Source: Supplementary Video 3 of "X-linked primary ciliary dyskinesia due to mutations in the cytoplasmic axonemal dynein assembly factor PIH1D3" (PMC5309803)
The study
The authors look for gene variants in people with primary ciliary dyskinesia, an inherited disorder of motile cilia, and examine the cilia of airway cells from affected individuals and healthy controls, using electron microscopy, antibody staining and high-speed video. They also study a zebrafish line with an insertion in the matching gene.

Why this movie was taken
It is a control recording, made for comparison with cilia from individuals carrying PIH1D3 variants. It shows human respiratory epithelium from a control, filmed by high-speed video microscopy and labelled "top view", so the ciliated surface is seen from above; a companion control movie gives the side view. It is a single greyscale panel with no fluorescent marker or colour code mentioned. Airway cells elsewhere in the study come from nasal brushings; the source of this sample is not stated separately. The file has 490 frames of 320 by 240 pixels. Frame rate, real duration and scale are not given for this movie, and no clock or scale bar is visible in the first and last frames.

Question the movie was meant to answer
Seen from above, what movement, if any, do the cilia of control airway cells show, and how does it compare across the field and over time?

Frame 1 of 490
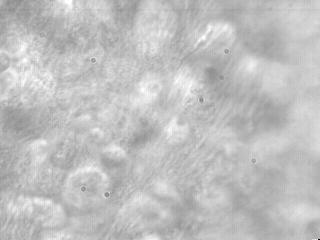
This is a sheet of human airway epithelium, whose multiciliated cells each carry a few hundred motile cilia on the apical surface, among mucus-secreting and other non-ciliated cells. Inside each cilium, ATP-driven dynein arms slide the doublets of a 9+2 axoneme against one another, and restraint of that sliding turns it into bending. In healthy airways the cilia beat roughly ten times a second, with a fast power stroke and a slower recovery stroke, and share a direction so that they push mucus along. Dynein arms are pre-assembled in the cytoplasm with the help of factors such as PIH1D3, and losing them can leave cilia stiff or immotile. This control sample shows what intact motors should do when seen from above.

At this instant the central epithelium carries fine, nearly parallel streaks, probably cilia leaning along a common axis, which would fit aligned polarity. Finer granular texture elsewhere may be cilia seen closer to end-on. The rounded, refractile profiles are probably cell apices or bulging cells, and one side of the sheet lies out of focus, so cilia there cannot be judged. A single frame cannot show beating; later frames must reveal whether these cilia change position, and whether neighbours move together.

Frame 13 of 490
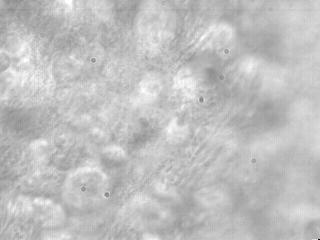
The cilia are moving while the cells that carry them stay put. Across these frames the rounded apices and bulging cells keep their positions and outlines, but the fine streaks between them are redrawn repeatedly. Beside the bulging cell at the upper edge of the central field, one sharp bright streak breaks into several softer ones. In the lower part of the central band the shafts sweep along their own slant, toward the side of the upper bulging cell, between about frames 4 and 15. Meanwhile the cilia above the large ringed cell move more slowly the opposite way. This supports reading the streaks as cilia and fits dynein-driven bending along a shared axis.

Drift of the tissue would have carried the cell outlines along, and a single bulk flow would not push neighbouring patches in opposite directions, so neither explains the motion well. Only part of a cycle is seen, so beat frequency and the identity of the power stroke remain open. The defocused side still cannot be judged.

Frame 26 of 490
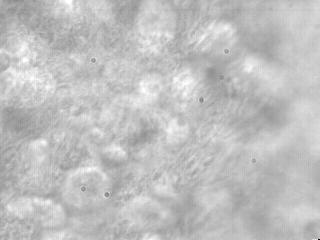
The cilia keep moving, and the same patches now switch between two appearances, as expected if shafts alternately lie along the surface and rise toward the viewer. In the corner beside the scalloped, bulging cell at the lower edge, slanted shafts give way to a granular texture by the end. Beside the upper bulging cell, the long streaks become shorter and broader, and fine slanted streaks bordering the blurred side appear and then soften.

The rounded apices stay fixed, so the motion belongs to the ciliary layer, with the basal bodies probably anchoring each cilium as its shaft swings. Above the large ringed cell the cilia end a slow movement and sweep quickly toward the side of the upper bulging cell, fastest near frame 26. Cilia farther from the ringed cell make the same sweep at about frames 12 to 20, so it reaches the ringed cell last. Such a lag within one strip fits a short metachronal wave, although a single passage could be chance. Focus and compression contribute to the softening, and no complete cycle yet gives a period.

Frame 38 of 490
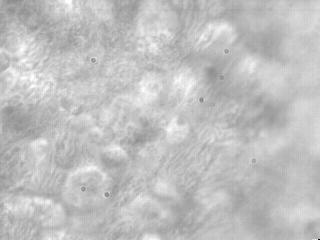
The cilia complete a sweep and settle into a flatter, lengthwise posture in several places, so the change is reversible, as a beat cycle requires. In the corner by the scalloped cell, the shafts that had dissolved into grain are slanted streaks again. In the central band, short, dotted profiles persist through the first third of the interval, then join into long parallel shafts that remain to the end. Above the large ringed cell, the quick sweep runs out by about frame 33 and leaves nearly upright streaks, while the bright cluster at the opposite edge from the blurred region becomes streaked slightly later.

The flat posture therefore follows the quick sweep in the patch by the ringed cell. From other work the power stroke is the faster half of the beat, so this sweep is probably the power stroke. The staggering shows that patches are at different beat phases, but one interval cannot tell whether their offsets are fixed. The upright streaks differ from the central slant, perhaps because basal bodies are oriented differently or the bulging surface tilts them.

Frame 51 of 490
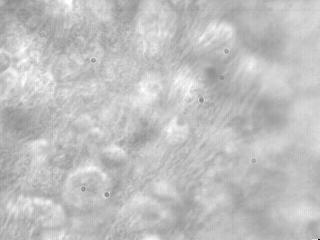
The cilia go on cycling, and neighbouring patches now diverge: one leaves its flattened posture while another makes its quick sweep. Above the large ringed cell, the nearly upright shafts persist briefly, blur, and give way to small rounded and dotted profiles as the slow return begins at about frame 42. The bright cluster on the far side loses its parallel streaks for an irregular mesh while its cilia sweep toward the side of the upper bulging cell, fastest near frame 49. Along the border of the blurred region, fine slanted shafts become clear in the second half of the interval, while the central band keeps its slant but looks more broken by the end.

Within the cluster the sweep starts earlier at its outer part and reaches its inner part several frames later, as expected of a local metachronal lag. A small dark-edged profile below the cluster vanishes midway; it could be a ciliary tuft or loose material, so it is weak evidence for transport. The cell outlines remain fixed, and too little time has passed to compare the patches' beat periods.

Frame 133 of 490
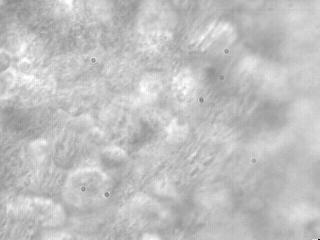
The cilia sustain their beating, and the same postures now return in the same places, as expected of a repeating dynein-driven cycle. Above the large ringed cell, the nearly upright shafts visible around frame 83 dissolve into grain by frame 95, then re-form to stand out again at frames 127 to 133. Their quick sweeps fall near frames 71 and 117, so a cycle lasts about 45 frames. The bright apex beside the dark central spot also goes from dots to slanted shafts and back, but its sweeps at 31 and 85 are about 54 frames apart, and those of the central band, at 65 and 119, give the same figure. These patches therefore beat at different rates, which suggests that each cell or small group sets its own pace and that coupling between them is too weak to lock them. Without a frame rate none of this can be converted to hertz.

The small dark-edged profile that vanished earlier reappears at the same spot, which makes an anchored ciliary tuft more likely than loose material. The quick sweeps keep one direction, toward the side of the upper bulging cell.

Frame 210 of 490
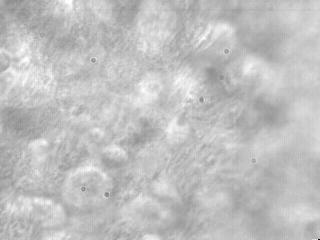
The epithelium holds a steady state: the cilia are still cycling between the same postures, with no sign of slowing, stalling or detachment. Sustained motion like this requires dynein arms that keep hydrolysing ATP. The patch above the large ringed cell shows streaked shafts at frames 173 to 179, grain from 185 to 197, and streaks again at 204; frames 160 and 204 look alike, as do 166 and 210, and its quick sweeps fall near 164 and 210. The small dark-edged profile nearby keeps the same period but sweeps about 10 frames earlier, which further supports an anchored tuft within the same beating group.

The bright cluster at the sheet's far side keeps a different pace. It lines up into parallel shafts near frame 191, and its sweeps near 151 and 201 are about 50 frames apart. It therefore slips by about 5 frames per beat against the ringed-cell patch, so the phase offset between them is not fixed. This is the behaviour of neighbouring oscillators that are not locked together. The central slant is less crisp than at frame 133, probably because of a different beat phase. The cell outlines stay fixed.

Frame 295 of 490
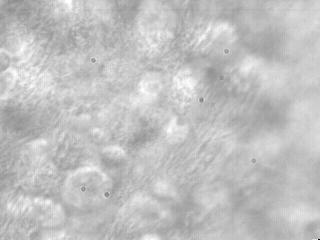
The epithelium is still in the same working state: the ciliary carpet keeps cycling, with no visible sign of fatigue, loss of cilia or change in tissue architecture. The central shafts, whose common slant had become less crisp by frame 210, are broken and dotted around frames 257 to 270, then lie long and parallel again from frame 276. Their return supports the earlier guess that the softening was a beat phase and not lost alignment, so the shared beat axis has held.

The patch above the large ringed cell is streaked through most of frames 251 to 270, granular from 276 to 289, and begins to streak again at 295, which matches its period of about 45 frames. The central band sweeps near 228 and 281, about 54 frames apart. The two patches are thus in different postures here, but a gap in period of about 9 frames per beat means the offset is passing and not a stable lag. In the central band the sweep also crosses the strip toward the blurred side, reaching the far edge later, so cilia that share a rate do show metachronal order.

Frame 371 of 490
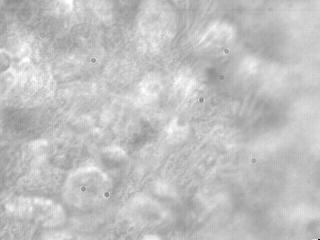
The control epithelium keeps working as before: its cilia return to the same local postures, the cell outlines hold, and no patch has stalled. The new evidence is that cilia within a patch move together. In the bright cluster opposite the blurred region, a curved margin is prominent around frame 321, gives way to slanted shafts by 340 to 346, and re-forms near 365. Quick sweeps near 302 and 354 come before each appearance of the margin. This is probably the edge of a tuft whose cilia sweep as a group, as expected if basal bodies on a cell share an orientation and the shafts are closely coupled through the fluid.

The patch above the large ringed cell is streaked at about 340 to 355 and granular on either side, again fitting about 45 frames. The central band has long shafts during that phase too: its sweep near 335 now falls close to the ringed-cell sweep near 343, whereas they were about 25 frames apart at 256 and 281. The patches have drifted toward the same phase because their rates differ, not because they have synchronised. The quick sweeps still share one direction.

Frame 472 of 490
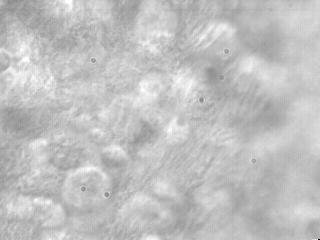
Near the end of the recording the control cilia are still cycling, on unchanged cell apices and with the same local beat axes, so their motility is sustained. The central shafts lie longer and straighter than at frame 371, but this is beat phase and not a gain in alignment: they are long at frame 422, broken and dotted from 435 to 447, then gradually realign by 466 to 472.

The patch above the large ringed cell is streaked from 435 to 447 and granular before and after. Both patches sweep together near 388, but the next sweeps come at 434 by the ringed cell and 445 in the central band. The faster patch is pulling ahead again, as expected of two unlocked rhythms of about 45 and 54 frames. Shafts bordering the blurred region straighten from about 447, ahead of the central band. Within that band the sweep still crosses toward the blurred side, a local metachronal lag. Cilia lacking dynein arms would be expected to lose most or all of this cycling. The quick sweep, probably the power stroke, keeps its direction; frequency in hertz remains unknown.

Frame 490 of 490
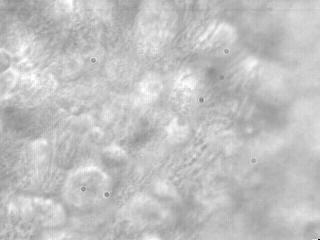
The control epithelium ends the recording as it began, with its cilia still cycling and patches trading postures. The central shafts lie long and parallel until about frame 478, then break from 481 into the short, dotted profiles that fill the band at 490, probably as the cilia rise toward the viewer. Above the large ringed cell, cilia go the other way: a quick sweep peaks near frame 480, and rounded grain becomes nearly upright streaks from about 481. That keeps this patch on its 45-frame rhythm. The central band is only starting its next sweep in the last frames, so the ringed-cell patch has moved further ahead of it than one beat earlier.

The shafts bordering the blurred region fade at about the same time as the central ones, so no steady lead between them can be claimed. Overall, this control shows sustained, locally aligned beating with a quick sweep in one common direction, separate rhythms in neighbouring patches and a local phase lag within a patch, probably driven by intact dynein arms. Frequency in hertz and mucus transport remain unmeasured.

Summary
This airway epithelium keeps its cilia beating throughout the recording while the cells beneath stay in place. From other work, each cilium bends because ATP-driven dynein arms slide its axonemal doublets. Here the shafts sweep back and forth along their own slant, lie lengthwise after the quicker sweep, and otherwise give way to grain or dots, probably as they rise toward the viewer.

The patch above the large ringed cell repeats about 11 times, with quick sweeps near frames 26, 71, 117, 164, 210, 256, 299, 343, 388, 434 and 480. Its period of 45 frames shows no slowing, and changes are gradual from frame to frame, so aliasing is unlikely. Other patches keep other rates: about 50 to 51 frames in the bright cluster, 54 in the central band and about 60 in a strip beyond the ringed cell. Offsets between patches therefore slip: the ringed-cell patch and central band sweep together near 388 but 11 frames apart by 434 to 445.

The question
The movie largely answers this. Control cilia show repeated, reversible, locally aligned beating from frame 1 to 490. Clear rhythmic movement covers about 60% of the field, and even the defocused side flickers at about 50 to 60 frames, though cilia there cannot be resolved. Across the field, patches differ in rate, phase and beat axis; over time, each rhythm is largely steady. In most rhythmic areas (88%) the faster movement points the same way, toward the side of the upper bulging cell, so it is probably the power stroke. Beat frequency in hertz and mucus transport are not shown. Healthy nasal cilia average about 10 Hz [PMC7545929]; at the 500 frames per second used there, these periods would be about 8 to 11 Hz, but the rate of this file is unknown. In the companion top view labelled PCD12, presumably an affected individual, local motion is about a third as large, although focus and lighting differ. One pair of recordings cannot test the role of PIH1D3.

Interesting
First, the carpet is a patchwork of separate rhythms, from about 45 to 60 frames per beat. Frequency patches in the zebrafish nose correspond roughly to individual cells [PMC9940908], so the same may hold here. I am confident of the different rates, less of the cell-by-cell cause; marking cell borders and changing fluid viscosity would test it.

Second, patches that share a rate show metachronal order. In the central band the sweep crosses the strip toward the blurred side, lagging by about two fifths of a cycle, in most beats. In the strip above the ringed cell it arrives last at that cell, about half a cycle late. Confidence is moderate, because the lag includes jumps that may be cell borders.

Third, the beat is asymmetric: above the ringed cell the quick sweep is about 1.4 times as fast as the return. This fits power and recovery strokes, but surface tilt could contribute; tracking beads with a known frame rate would confirm which stroke moves fluid. Beat axes also differ locally, through incomplete basal-body alignment or tilt of bulging cells; basal-foot staining would separate these.

